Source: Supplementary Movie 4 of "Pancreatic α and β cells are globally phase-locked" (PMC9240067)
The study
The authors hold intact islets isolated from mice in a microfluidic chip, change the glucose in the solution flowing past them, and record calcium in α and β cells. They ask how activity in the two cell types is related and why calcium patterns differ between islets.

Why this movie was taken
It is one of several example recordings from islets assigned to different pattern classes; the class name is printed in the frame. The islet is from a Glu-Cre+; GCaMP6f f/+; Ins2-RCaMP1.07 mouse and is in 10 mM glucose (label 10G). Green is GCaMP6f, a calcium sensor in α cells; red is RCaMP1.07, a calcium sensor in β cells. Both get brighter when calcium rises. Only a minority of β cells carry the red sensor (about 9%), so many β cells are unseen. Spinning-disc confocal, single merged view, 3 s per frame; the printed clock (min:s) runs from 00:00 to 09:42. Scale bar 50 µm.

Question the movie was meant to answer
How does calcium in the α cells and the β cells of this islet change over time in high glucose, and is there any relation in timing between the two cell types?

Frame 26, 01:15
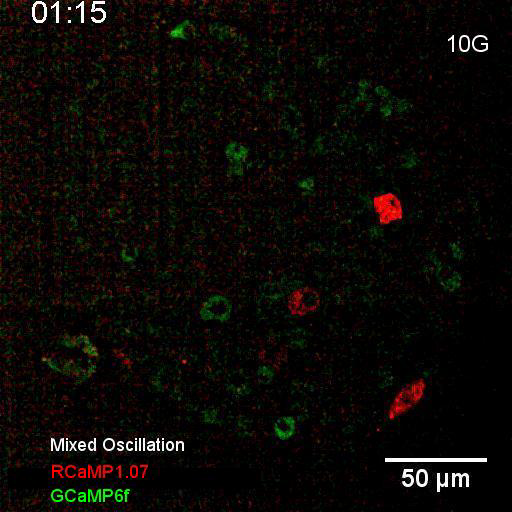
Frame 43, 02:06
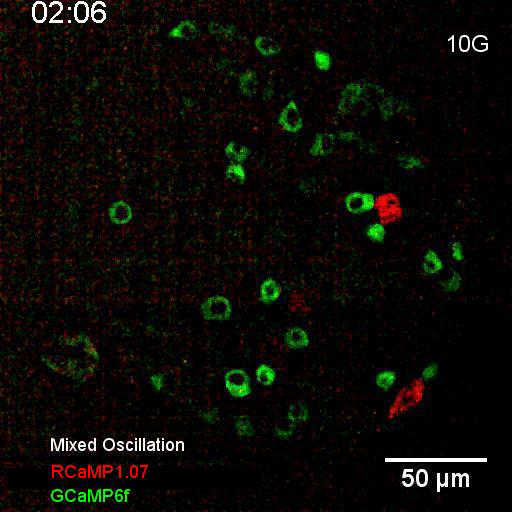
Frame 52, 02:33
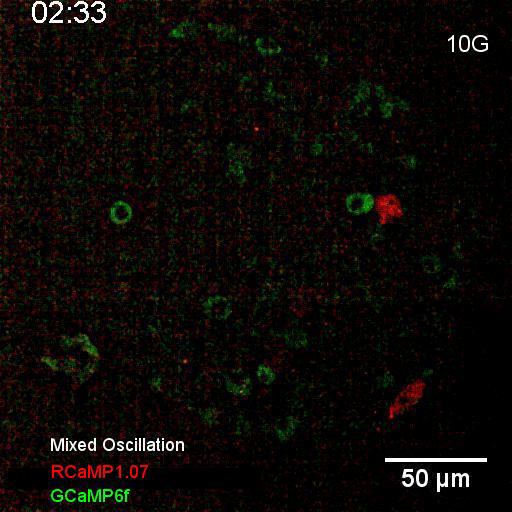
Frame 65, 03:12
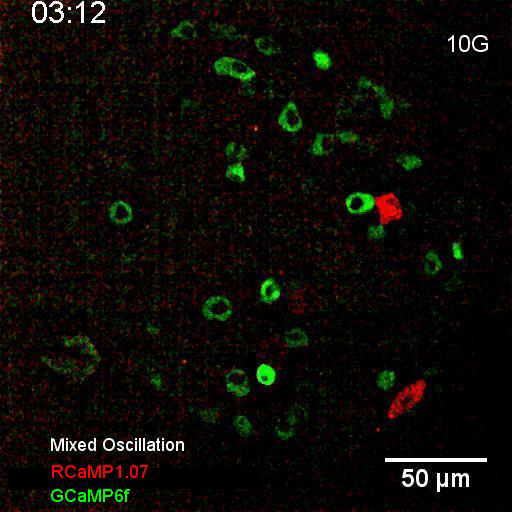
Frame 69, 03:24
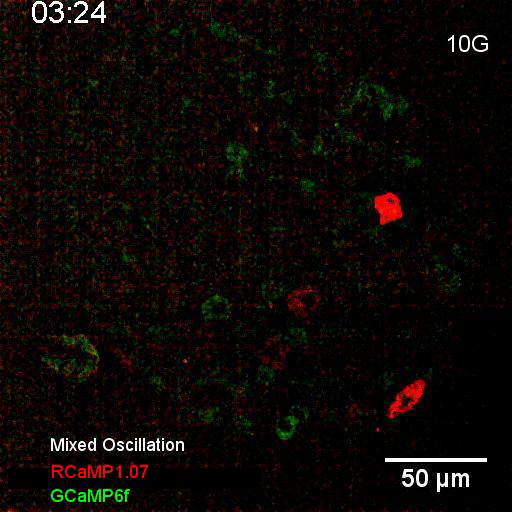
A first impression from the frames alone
Short β pulses start while α cells are firing; long β pulses start after the α burst has largely run down. Seen: β cells restart during an ongoing α burst at 01:51, 03:21, 04:48, 07:18 and 08:45, and each of those pulses is short (about 12-18 s). Before the long pulses most α cells have already faded (02:33, 08:00; less completely at 05:24). α state at β onset therefore predicts pulse length as well as the preceding rest does, and the summary considered only rest length. Established: glucagon can raise β-cell cAMP and excitability. Inference: short pulses may be premature, α-assisted reactivations of β cells not yet ready for a long phase, while long pulses start on the β cells' own slow rhythm. Against sufficiency: the full α burst at 06:06 was not followed by a short pulse. Rest length and α state are confounded here.

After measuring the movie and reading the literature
Short beta pulses begin during alpha bursts
In this one mouse islet, brief calcium pulses in the insulin (beta) cells begin while the glucagon (alpha) cells are active and longer ones begin after they quieten, but because every short pulse also follows a short rest the movie cannot show which of the two sets the length.

The causal question cannot be settled here: within this islet, rest and α activity change together, and no manipulation is shown. What can be counted is the pattern. Fourteen β upstrokes stand clear of noise; among twelve complete pulses, six are short (9-15 s) and six long (24-36 s). All five short pulses the first reader named begin with α cells active (0.35-0.87 of maximum), and all six long ones begin with α low (0.10-0.24). A sixth short pulse, at 00:24, is missing from the finding: α was only beginning to rise (0.14, 13% of cells) when it started. At the five named onsets α falls sharply within 3-6 s.

Does α state predict length as well as rest? Nearly: one cut-off sorts 11 of 12 pulses by α and 12 of 12 by rest. The α burst follows each β pulse on a stereotyped course, so its level mostly reads off elapsed rest. With rest known, α adds nothing measurable in the composite or in any of five cells; with α known, rest still counts in the composite and four of five cells. But dropping the 00:24 pulse weakens rest's advantage to p=0.125, and rest does not grade length within either class. At 06:06 a full α burst brought no early β restart, so a burst is not sufficient; that pulse does not separate rest from α at onset.

Evidence on the other side matters. In the fast islet 8 of 8 pulses are short and begin with α partly active, even after sub-threshold times like those before long pulses here; in the slow islet 5 of 5 are long and begin with α silent. Between-islet differences confound this, but it fits an α role. So does the source's Supplementary Fig. 9b, where β pulses look wider under receptor block in one example islet. I put β recovery at about 45% and α-assisted shortening at about 30%.

Most of the pattern is in the source: this trace (Fig. 3f), truncated and free α transients in four mixed islets (Fig. 7g,h), narrower β pulses in fast cycles, and a model driven by α stimulation. The supplements opened plot mixed cycles and glucagon effects on period, but I found no plot of pulse length against rest or α level.

A near-constant upstroke interval (11 of 12 at 39-48 s after 00:24) suggests alternans, but the lack of graded restitution and two misfit intervals make this weak. The result is an ordinary, mostly published pattern with an unresolved confound.

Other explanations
1. α-assisted premature restart yields short pulses (~30%). For: 5 of 6 short onsets with α clearly high and the sixth with α just rising; fast 8 of 8 and slow 5 of 5 fit; adding glucagon turns slow islets fast, and receptor block or β-cell GCGR loss lengthens period, with pulses visibly wider in the Supplementary Fig. 9b example. Against: 00:24; 06:06 shows insufficiency; α adds nothing measurable once rest is known, but n=12 with rest and α nearly redundant has little power.
2. Two intrinsic β rhythms (compound oscillation), α only following (~15%). For: pair cycles of about 87 s; slow and fast components occur in β cells. Against: short pulses come singly after the long plateau, not riding on it.
3. Optical artefact, or a regional event seen in too few red cells (~5%). Separate cells agree and background is flat, but only 5 red cells are seen and b2 barely joins 2 of 6 short pulses.
Remaining ~5%: none of these.

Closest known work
Nearest: PMC9240067 (source; opened in passages and figures). Same: this trace, truncated versus free α transients, shorter β width in fast cycles, α drive as explanation. Left as new: only the per-pulse tally of β length against α level and rest, and the 00:24 and 06:06 events.
PMC5767697 (opened, passages): light-activating β cells suppresses α cells through δ cells and somatostatin; fits the α fall at β onset; no mixed cycles in passages read.
PMC8021717 (opened, passages): fast β oscillation frequency depends on the phase of a slow component; α not measured in passages read.
PMC3855743 (opened, passages): durations of β voltage and calcium oscillations; no relation to rest in passages read.
Phase resetting of β bursting is from memory only: two searches found no paper. The alternans search returned only cardiac papers.

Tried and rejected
Rest as a graded predictor inside short or long classes: not found. Rest-over-α advantage as robust: not robust, lost on dropping 00:24 (p=0.125). 06:06 as evidence separating rest from α at onset: withdrawn, it shows only insufficiency of the burst. Peak α in the rest: no relation (rho 0.08). Threshold 0.55: splits pulses at noise dips. One rest rule across islets: fails. Order of α fall and β rise inside the onset frame: not resolvable at 3 s.

